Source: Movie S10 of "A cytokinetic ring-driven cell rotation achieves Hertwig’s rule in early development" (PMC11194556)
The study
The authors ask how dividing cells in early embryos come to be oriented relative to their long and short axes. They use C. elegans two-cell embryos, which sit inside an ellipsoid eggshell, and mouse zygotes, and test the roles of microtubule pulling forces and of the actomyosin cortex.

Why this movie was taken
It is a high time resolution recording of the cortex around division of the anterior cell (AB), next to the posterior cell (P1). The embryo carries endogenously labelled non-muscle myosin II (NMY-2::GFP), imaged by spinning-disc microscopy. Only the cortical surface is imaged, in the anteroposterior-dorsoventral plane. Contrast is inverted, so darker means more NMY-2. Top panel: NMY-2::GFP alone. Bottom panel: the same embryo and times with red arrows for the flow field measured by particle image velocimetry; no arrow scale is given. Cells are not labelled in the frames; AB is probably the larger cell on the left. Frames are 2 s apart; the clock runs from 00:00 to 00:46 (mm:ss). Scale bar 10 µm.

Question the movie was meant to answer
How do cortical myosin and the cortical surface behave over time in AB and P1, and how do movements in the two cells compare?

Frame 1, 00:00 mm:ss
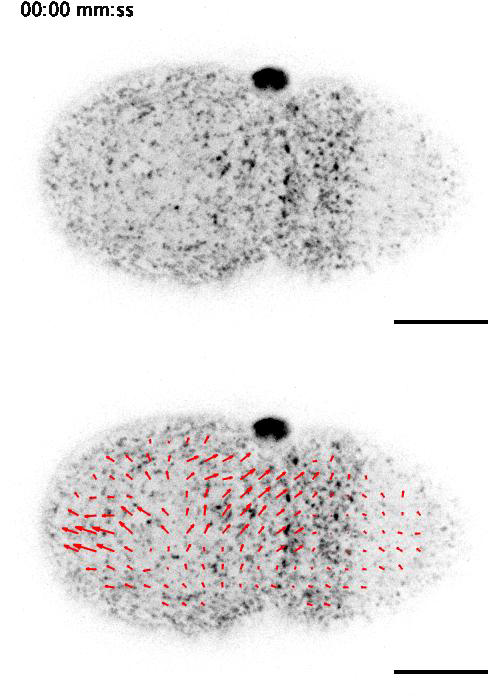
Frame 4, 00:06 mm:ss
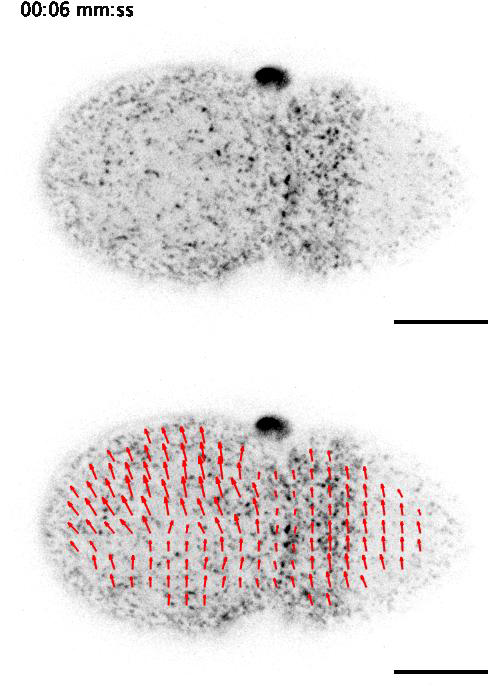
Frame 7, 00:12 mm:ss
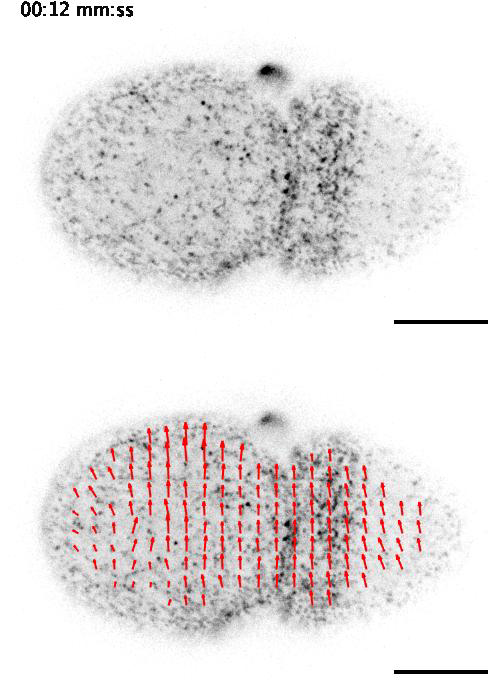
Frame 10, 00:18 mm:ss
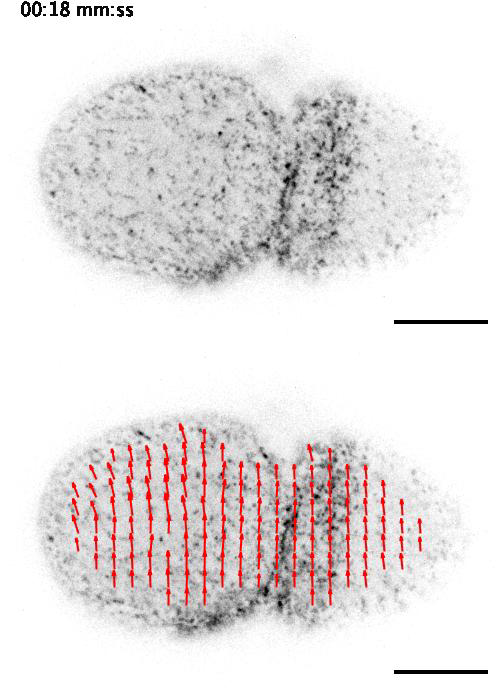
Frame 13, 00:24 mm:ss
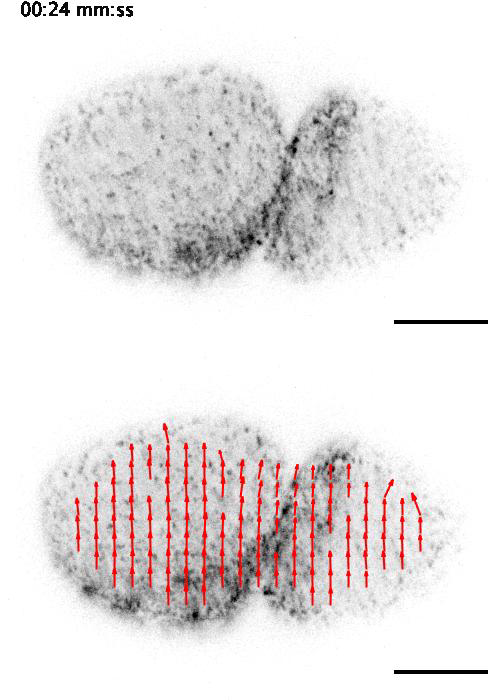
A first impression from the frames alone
AB's face loses its coarse NMY-2 foci nearly in place before the fast roll. Seen: at 00:00 AB's posterior half carries many large foci. By 00:12-00:16 they are fewer, smaller and scattered, although the surface has travelled only about 1-2 µm. P1's neighbouring foci stay dense, which argues against bleaching or defocus alone. Later the equatorial zone arrives from about a quarter turn away, so this early face was probably a future-daughter pole facing the objective. Established: in other dividing worm cells, spindle asters and associated regulators clear contractile proteins from the poles around anaphase. Inference: the movie may catch AB's polar clearing immediately before the roll, giving it a cell-cycle time and a possible trigger: softening poles let AB elongate.

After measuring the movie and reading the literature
Worm cell's exposed face dims while it stretches
In one two-cell worm embryo, the exposed face of the front cell loses about 16% of its myosin brightness in the 16 seconds before the fast roll while that surface stretches on average by 12-18%, but the dimming does not follow the stretch from place to place, so its cause is not settled.

The first reader proposed that AB's visible face loses myosin foci just before the embryo rolls, as polar clearing, and that this might trigger the roll. Perturbation and a spindle marker would be needed to prove that; neither exists here, and only one embryo carries NMY-2.

The dimming is real. In boxes moving with the surface, mean NMY-2 on AB falls by 16-17% in 16 s while the P1 band stays at 1.01. All 20 of 20 AB blocks dim; P1 blocks scatter about 1. Spot width is steady, whereas deliberate blur widens spots by half, and P1's rear is as bright at the end as at the start, against defocus and strong bleaching. The surface moves only 1.3-1.6 µm. But dimming covers the whole face, and loss of coarse foci is significant only next to P1 (area 0.59; anterior 0.87, interval spanning 1). Foci become smaller and weaker more than fewer (27 to 23).

The face also changes area: AB expands by 12-18% while the P1 band shrinks by 11%; synthetic rolls show this is not projection. On average this matches the dimming, and I first read it as dilution. The local test went against that: across 126 overlapping patches stretch and intensity are unrelated (0.00; 20 blocks +0.24, p=0.31), blocks that hardly stretch still dim, and P1 shrinks without brightening. Dilution may contribute but is not shown. Next to P1, texture falls further than stretching and dimming predict.

The face is probably polar by inference: Fig. S5B, which looks like this embryo, puts the ring about 73 degrees away at the start, and cortex arriving later from the ring side is brighter and mostly rising, though one band falls. Polar clearing is the simplest reading, about even odds; an AB-wide cell-cycle decline is not excluded, since P1 is at another stage. Triggering is untested: dimming is under way in frame 1 and overlaps the slow roll, and the paper finds rotation follows ring intensity.

The paper draws inhibited, expanding poles in its model and its Fig. S5B kymograph dims early without comment; in what I read and viewed it measures neither polar NMY-2 nor strain. The nearest opened work is in zygotes: dynein removal of polar myosin (PMC7401816) and polar expansion under ring tension (PMC6063732). What remains new is one AB cell seen nearly pole-on, in which dimming and stretching coincide on average but not locally: a new case of a known kind, cause open.

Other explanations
1. Dilution by stretching. For: average area gain matches average dimming (intensity x area 0.995 anterior, 0.93 posterior). Against: no patch-to-patch relation (0.00 over 126 overlapping patches; +0.24 over 20 blocks), unstretched blocks dim too, and P1 shrinks without brightening. About 25% as main cause; local strain is noisy, so a contribution remains possible.
2. AB-wide cell-cycle change: end of foci assembly or normal turnover as AB passes mitosis (zygote focus lifetime about 29 s). For: dimming is uniform. Against: equatorial bands rise. P1 is at another stage, so it is no control for this. About 20%.
3. Bleaching. P1 rear is 28.7 at frame 1 and 29.0 at frame 24. P1 shrinkage could hide some bleaching in the P1 band over 16 s (intensity x area 0.90), so a few percent is not excluded. About 5% as main cause.
4. Defocus or z-shift: spot width and outlines steady. Under 5%.
5. Foci carried out of view: moving boxes still dim. Under 5%.
6. Clearing triggers the roll (separate question): loss overlaps slow roll from frame 4, precedes fast roll, onset unseen; the paper finds ring intensity predicts rotation (rho -0.8, Fig. 4C). Untested; about 10%.

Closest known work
Nearest: PMC7401816 (opened, keyword passages): dynein-mediated removal of myosin II from polar cortex after anaphase onset in zygotes. Same: polar NMY-2 loss. Differs: zygote, midplane, mechanism tested there, not here. 
PMC6063732 (opened, passages): zygote polar cortex expands under ring tension. Same: polar area gain. Differs: zygote; here AB face. 
PMC9799973 (opened, passages): Aurora A reduces cortical ECT-2 near asters; cites Mangal 2018, which I did not find or open. 
PMC6803361 (opened, passages): zygote NMY-2 foci flow to the equator, many dissociate, lifetime 29 s; rotational flow under load. 
PMC7394549 (opened, passages): AB NMY-2 flows and profile along the division axis; no face-on pre-roll dimming in passages read. 
PMC8490981 (abstract only): polar actomyosin loss at mitotic exit. 
Left as new: only the AB instance, seen nearly pole-on, with concurrent area change measured, in one embryo.

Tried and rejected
Dilution as the main explanation (my first reading): average match but failed the patch-by-patch test. Following individual foci: tracks jump to neighbours and random seeds reach the same amplitude. Counts in fixed boxes: weak change. Pattern correlation decays similarly in AB (0.36-0.41) and P1 (0.45) over 16 s, so turnover itself does not distinguish them. Defocus, outline shift: rejected. Eulerian strain fit replaced by patch tracking with synthetic controls. Checks failed with script errors. Lifeact movies: no test of NMY-2.

